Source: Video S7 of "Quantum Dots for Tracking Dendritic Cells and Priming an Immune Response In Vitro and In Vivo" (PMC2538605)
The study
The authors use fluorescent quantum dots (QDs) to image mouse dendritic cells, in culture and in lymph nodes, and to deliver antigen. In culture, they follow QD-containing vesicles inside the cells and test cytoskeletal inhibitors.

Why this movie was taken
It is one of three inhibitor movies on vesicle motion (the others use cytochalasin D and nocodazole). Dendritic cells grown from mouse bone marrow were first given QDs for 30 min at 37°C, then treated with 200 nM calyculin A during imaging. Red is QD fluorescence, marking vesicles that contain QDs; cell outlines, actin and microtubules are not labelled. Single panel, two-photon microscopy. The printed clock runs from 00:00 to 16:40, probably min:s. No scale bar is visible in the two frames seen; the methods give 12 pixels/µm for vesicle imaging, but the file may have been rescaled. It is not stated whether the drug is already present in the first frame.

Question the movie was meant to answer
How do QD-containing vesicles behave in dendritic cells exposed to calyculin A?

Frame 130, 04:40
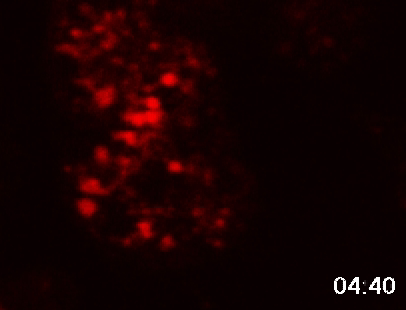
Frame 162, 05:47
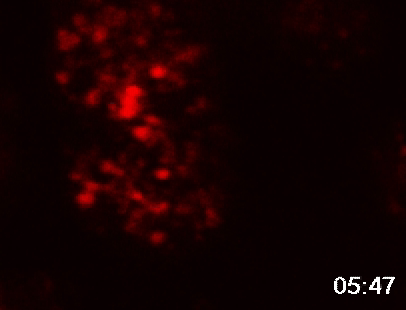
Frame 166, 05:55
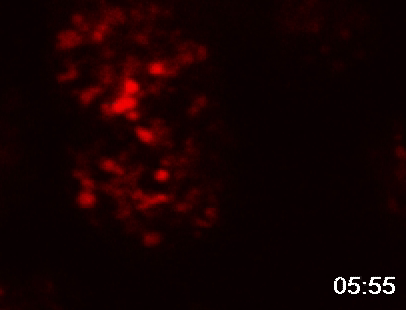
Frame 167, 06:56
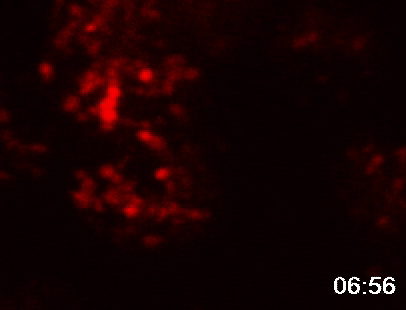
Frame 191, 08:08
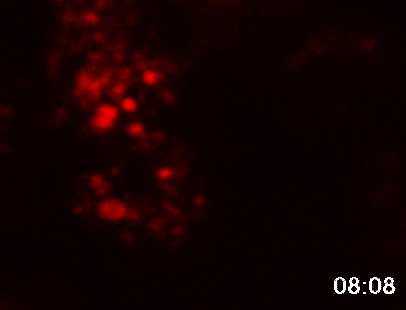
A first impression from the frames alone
A cell-spanning strand crosses a second strand, hooks along the far edge, then breaks into spots. Seen: at 05:30 a thin continuous line spans most of the lower body, meets an oblique strand near mid-cell in a cross, and bends where it reaches the far margin. By 05:47 separate spots lie along the same course. Inference: crossing and bending at the margin resemble microtubule geometry, so this may be an endosomal tubule stretched along a track, or vesicles queuing on it. The breakup into spots could be scission along the tubule. Mouse bone marrow dendritic cells form endosomal tubules (PMC7156633), but one this long under phosphatase inhibition is not covered by the background.

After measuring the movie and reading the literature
Quantum dot strand assembles, then pulls back
In one drug-treated dendritic cell, separate glowing compartments lined up once into a thin line across the cell for about 15 seconds, lost the far end and shrank back into bright blobs; a shorter, more beaded line had formed in the same cell before the drug was added.

The question is whether a dendritic cell under calyculin A draws one endosomal tubule across its body and cuts it into pieces. One such line, in one cell, is real. At frame 154 it runs about 127 px (chord 113), roughly 10 um at the stated scale, with no point darker than 47; the best of 124 control routes had a minimum of 37. An automatic search agreed: strand frames scored a median 0.668 against 0.43-0.50 elsewhere in the movie. No splice falls in the window, and vesicle speeds are far too low for a motion streak.

Its history differs from the first reading. A bright bead moves right at about 0.2 um/s during frames 143-148 and stops mid-cell. The hook at the far margin already exists as a separate piece, and another piece appears between. The gaps fill only at frame 153. The crossing strand is older, from about frame 124. At frames 155-156 the distal piece separates once; the rest shortens and brightens into one or two blobs by 162-164, keeping its fluorescence. This looks like recoil or condensation, not scission at several points.

So the proposed kymograph shows neither a single front nor independent spots throughout. Short tubules or elongated vesicles lining up on a track, perhaps joining, fits best. Membrane continuity and the track's identity are untested, and packed vesicles remain a serious rival.

The drug link is weak. Before the calyculin label, frames 25-33 of the same cell contain a horizontal strand spanning about 90 px at frame 31, which separates into spots and a rod; the automatic search ranked that frame first of 17 pre-drug frames (0.604). Outside the event, post-drug frames scored no higher than pre-drug ones, and a pre-label frame of the cytochalasin movie reached 0.641. The event is smoother and longer than any of these, but it is a single event without a vehicle control. No full strand appeared in the five other movies opened, though they were only sampled.

The paper says calyculin-treated vesicles sometimes travel longer paths, probably along microtubules, citing this movie; passages found do not mention tubules. Fig 3Q shows tracks, and Fig S3 shows fixed cells with actin but no strand. Endosomal tubules in this cell type are established (PMC7156633), as are motor-driven tubules in phagocytes (PMC6913987, PMC8203412). I call it a new case of a known kind, with cause untested. Blind scoring of vehicle and drug movies with membrane and tubulin markers would settle it.

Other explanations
1. Separate vesicles queuing on a track, blurred into a line (25%). For: assembled from pieces; pre-drug strand beaded. Against: path CV 0.21-0.27 at frames 154, 155 and 158 and shortening as a unit.
2. Tubule lengthened by calyculin A through motors or blocked scission (5%). For: highest strand scores are after the drug. Against: 1 event; pre-drug strand at frame 31; a pre-label S5 frame scores 0.641; the rest of the post-drug period is not raised.
3. Cell fold, nuclear edge or structure entering focus (4%). For: the cell is rounding, and signal along the course rises during 143-154. Against: bead-led extension, withdrawal along the line, no global intensity jump. A local focus change is not excluded.
4. Motion streak or encoding artefact (1%). Averaging is 15 video frames, 0.5 s; at burst speed a vesicle moves about 5-9 px, against 115-127 px lasting about 8 frames.

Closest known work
NEAREST, PMC7156633 (opened, passages): mouse bone marrow dendritic cells, live; endosomes form tubulations that fail to detach without Kif5b or with nocodazole; microtubules needed for scission but not formation. Same: cell type, live endosomal tubules. Left as new: a QD-filled strand spanning the cell, assembled from pieces and pulled back, in a calyculin-treated cell (1 event).
PMC6913987 (opened, passages): LPS converts macrophage and dendritic cell endo-lysosomes into tubular networks, using motors on microtubules. Differs: LPS, hours.
PMC8203412 (opened, passages): RAW264 macrophages; long Rab10 tubules move along microtubules. Differs: optogenetic Rac1; tubules lack endosome/lysosome markers tested.
PMC3091875 (abstract only): tubular endosome fission triggers acidification and movement.
PMC4270777 (abstract only): Salmonella-induced filaments extend and collapse at 0.4-0.5 um/s; about 0.2 um/s here, different cause.
No paper on endosome tubules under calyculin A or okadaic acid appeared in two searches.

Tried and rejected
Hessian-skeleton length detector: not discriminating (nocodazole cell 95 px against 74 px for the strand; missed frame 153); not used. Bead auto-tracker: unusable; speed is from the a check kymograph. Eye-chosen endpoints were repeated with automatic ones, which kept the event on top but at smaller margin. In a check boxes differ in size, S5 and S6 samples are tiny because of run time, and some high-scoring paths elsewhere may be rows of vesicles (frame 5, S5 frame 12 not checked by eye). In frames 29-30 of a check the left endpoint is off the strand, so only 31-32 are used. S3 shows elongated bright bodies and faint rim lines, not a clear cell-spanning strand.

